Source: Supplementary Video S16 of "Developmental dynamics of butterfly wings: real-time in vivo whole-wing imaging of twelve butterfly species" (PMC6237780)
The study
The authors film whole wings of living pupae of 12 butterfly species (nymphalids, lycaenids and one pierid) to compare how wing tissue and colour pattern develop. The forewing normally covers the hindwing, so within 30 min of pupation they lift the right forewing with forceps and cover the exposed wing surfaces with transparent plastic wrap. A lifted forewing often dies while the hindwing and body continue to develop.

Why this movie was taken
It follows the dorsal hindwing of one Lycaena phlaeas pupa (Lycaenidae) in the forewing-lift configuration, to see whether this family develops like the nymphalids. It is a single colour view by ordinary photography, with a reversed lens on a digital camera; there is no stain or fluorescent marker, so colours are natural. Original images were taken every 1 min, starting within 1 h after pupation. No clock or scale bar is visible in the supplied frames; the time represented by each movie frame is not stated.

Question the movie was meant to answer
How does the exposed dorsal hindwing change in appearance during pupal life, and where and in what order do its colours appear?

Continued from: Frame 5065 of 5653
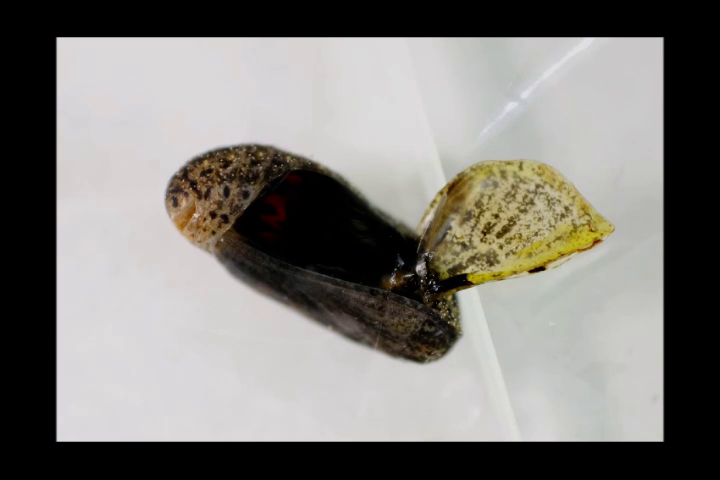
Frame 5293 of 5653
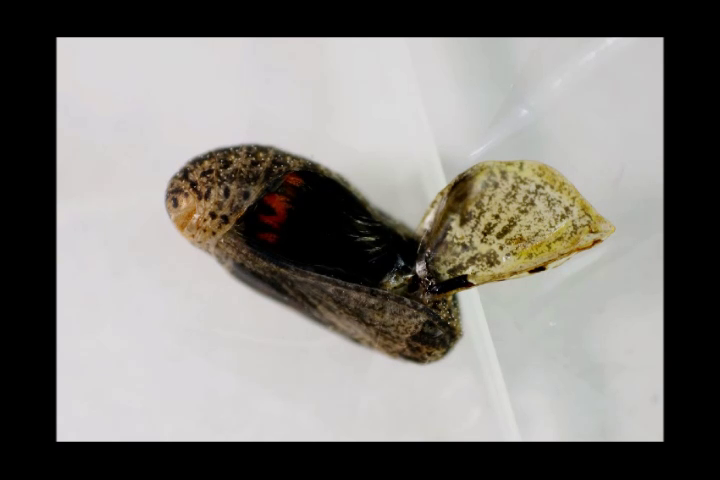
The pupa is probably now clearing the fluid between its adult body and the old pupal cuticle, as the animal readies itself for emergence. The hindwing first stays dark, its red band dimming slightly, while pale outlines appear around the leg and antenna cases by about frame 5200. Then, within the last sixth of the interval, the band turns bright orange-red and pale, hair-like streaks stand out near the wing base. Pigment synthesis is unlikely to act that fast, while air replacing fluid around scales would abruptly restore light scattering. In other insects, moulting fluid is resorbed before eclosion.

Much of the appendage region turns from charcoal to mottled brown with that step, as expected if its cuticle separates optically from dark tissue beneath. The opposite forewing's far end is still charcoal, so the change travels region by region, which fits a retreating fluid better than a change in pigment.

The lifted forewing's yellow edge pales too, so the yellow was perhaps fluid, though drying could also do this. The steady background argues against a simple exposure change. This favours wetting over the ventral melanin I proposed for the band's dimming. The butterfly has not emerged.

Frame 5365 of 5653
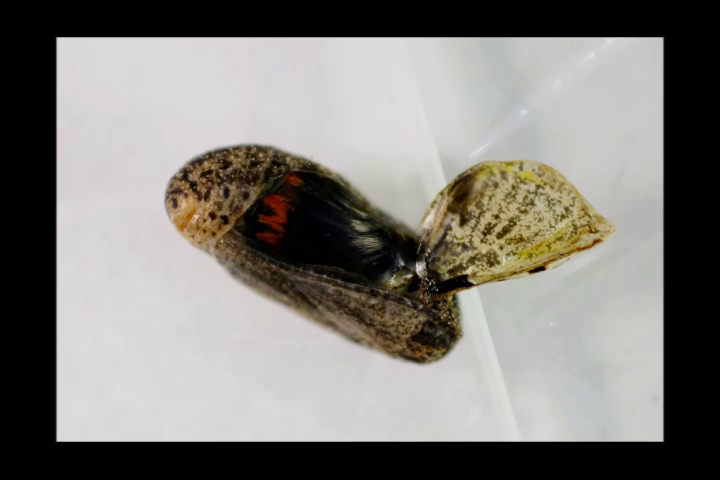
The pupa is probably finishing the clearance of fluid from around its adult wing, and then waiting to emerge. Most of the change comes in the first third of the interval: the sparse pale hairs near the hindwing base widen into broad tufts, the orange band fills in toward the leading edge, and the last charcoal stretch on the underside, over the opposite forewing, turns brown. The black scales then take on a faint blue-grey sheen, and little changes afterwards. A quick step followed by a plateau fits air replacing fluid patch by patch, restoring scattering from scale ridges, better than new pigment synthesis.

The basal hairs now look pale, so I probably erred in suggesting that long hair-scales carry the basal melanin; the black more likely lies in scales beneath them, although gloss could also brighten dark hairs.

In the lifted forewing, yellow fades from the leading edge, and another yellow patch stands out along the inner edge, consistent with remaining fluid draining or drying. The basal strip beside the hinge pales to tan, but the dark patch next to it holds. No full adult pattern forms there, and the butterfly has not emerged.

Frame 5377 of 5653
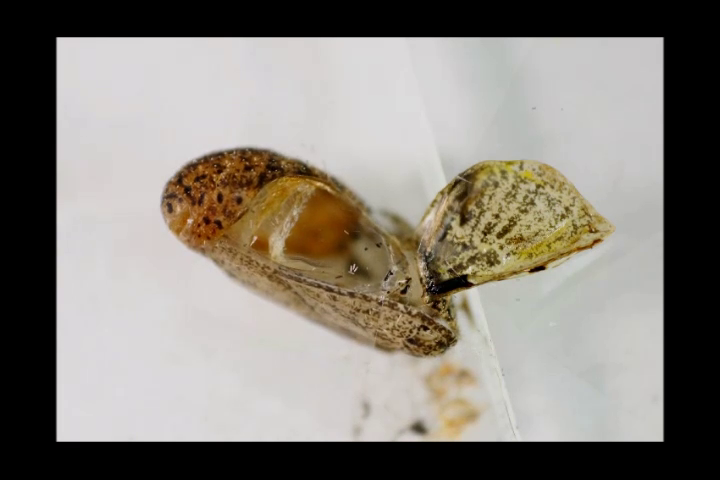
The butterfly has emerged, leaving its pupal shell. This happens between one sampled view and the next, so neither the splitting nor the climb-out is caught. The hindwing pattern leaves with the adult, and the clear hindwing cuticle now opens onto an empty interior backed by the orange-brown far wall. The head end looks hollow and open, and the appendage and abdominal cases lighten as dark tissue no longer lies beneath them. This confirms that the hindwing's adult pigment lay in tissue under the cuticle, and fits fluid clearance as preparation for eclosion.

A crumpled white strand remains inside, perhaps shed tracheal or cuticular lining. Black specks persist near the hindwing base, so some wound melanin probably lay in the cuticle. Blurred orange-brown stains outside the head are probably meconium, the pupal waste voided after eclosion.

The yellowed forewing stays attached, with the dark patch near its base still in it, so the blade was apparently abandoned along with whatever tissue had darkened there. Afterwards only small rods appear, possibly loose scales.

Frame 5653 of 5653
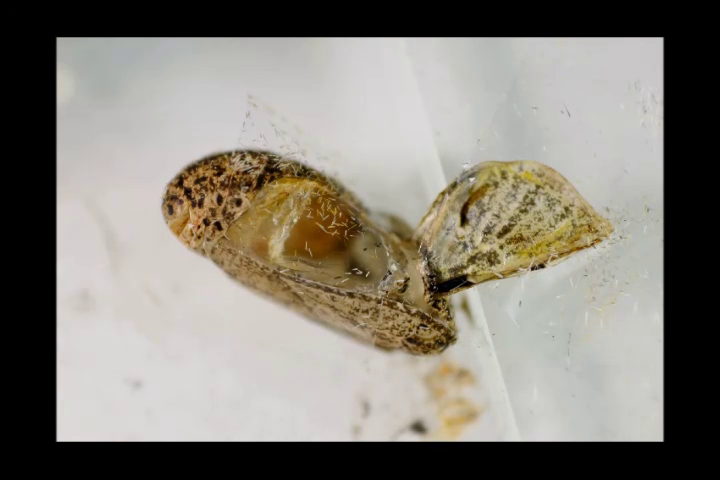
The empty pupal shell is now drying, with no further development in it. The abdominal cuticle pales from wet-looking orange-brown to matte tan, mostly in the first third of the interval, and then holds. Residual moulting fluid or meconium probably evaporates, so air scatters more light from the cuticle. The dark flecks keep their positions, confirming that their melanin is fixed in the shell, while some of the orange-brown seen through it after emergence was probably fluid rather than tanned cuticle.

Many more small rods settle early on the shell and wrap, with another batch at the end. They are probably scales shed by the adult moving nearby, though it is not clearly in view.

In the abandoned forewing, the dark patch near the base greys and leaves a narrow dark, brown-edged arc, and the yellow dulls, consistent with shrinkage and loss of trapped fluid. The blade never formed an adult pattern, with only that basal patch possibly made by surviving tissue, whereas the hindwing completed its sequence of orange first, then melanin from several sites.

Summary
The hindwing is a living epithelial bag that first reshapes its edge, then builds scales, then colours them on local schedules. Times are frame numbers, because real time per frame is not given. By frame 97 the pupal shell had tanned in fixed flecks, and by 805 the lifted forewing's base was black, probably from clotted, melanized haemolymph. Between about 1350 and 1650 a pale tissue edge swept inward from the hindwing's outer rim by roughly a tenth of wing length, then moved slightly back out by 2200 and settled, probably as the adult margin. The tracheae slackened from about 1750. The wing twitched occasionally until about 2350, then whitened strongly (to 3637), probably as unpigmented scales formed. The eye darkened from about 3200. Orange became distinct before 4345. Melanin followed between 4345 and 4573, starting at the base, then in spots along the orange band; the mid-blade filled by about 4753 and the veins and back-side sector by 5065. The band dimmed, then brightened abruptly from about 5270, probably as fluid around the scales gave way to air. The adult left between 5361 and 5371. The lifted forewing's blade never formed an adult pattern, though a small patch beside its hinge darkened late.

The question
The movie answers this clearly for the order of visible colours in one pupa, and partly for when they arise. The hindwing goes from translucent green (1, 805) through milky white and cream (3637) to yellow-buff with a first orange patch at its outer, back-side corner (4345). Orange extends along the outer margin; dark colour then appears near the base and in two spot rows flanking the orange (4573, 4645). It fills the mid-blade between veins and the strip just outside the wing edge, probably fringe (4645–4780), and lastly the veins and back-side sector (4849–5065). Another lifted pupa of this species shows the same order (Supplementary Video S15). Orange onset is gradual, from a faint ochre by about 3200, and real ages cannot be given. Individual scales and pigment chemistry are not resolved; orange need not be an ommochrome, which in butterfly wings is reported only from nymphalids (PMC4815134).

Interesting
1. The hindwing edge retreats, merges with an inner contour and re-expands (about 1350–2200). This matches the peripheral adjustment of the lycaenid *Zizeeria maha*, where ventral and dorsal epithelia shrink separately and then join (PMC8320941). I am confident of the movement, less so of which sheet moves. Labelling the two epithelia with different vital dyes would settle it. Unlike in *Z. maha*, the slack tracheae did not visibly tighten again.

2. The orange band dims to dark red by 5065, then brightens abruptly from about 5270, as pale basal hairs appear and the cases over legs, antennae and opposite forewing lighten region by region. Moulting fluid probably gives way to air around finished scales. I am fairly confident, since pigment synthesis should be slower and Video S15 shows the same step. Rewetting dissected wings in index-matched fluid, with reflectance measurements, would test this.

3. Scales over the veins and in the back-side sector blacken late but reach the same ground colour (4753–5065). This could mean that timing and fate are set separately. I am confident of the lag, less so of its cause, since pale vein tissue may contribute. Staged in situ hybridization for melanin genes such as *tan* or *Ddc*, with sectioned wings, could separate these.

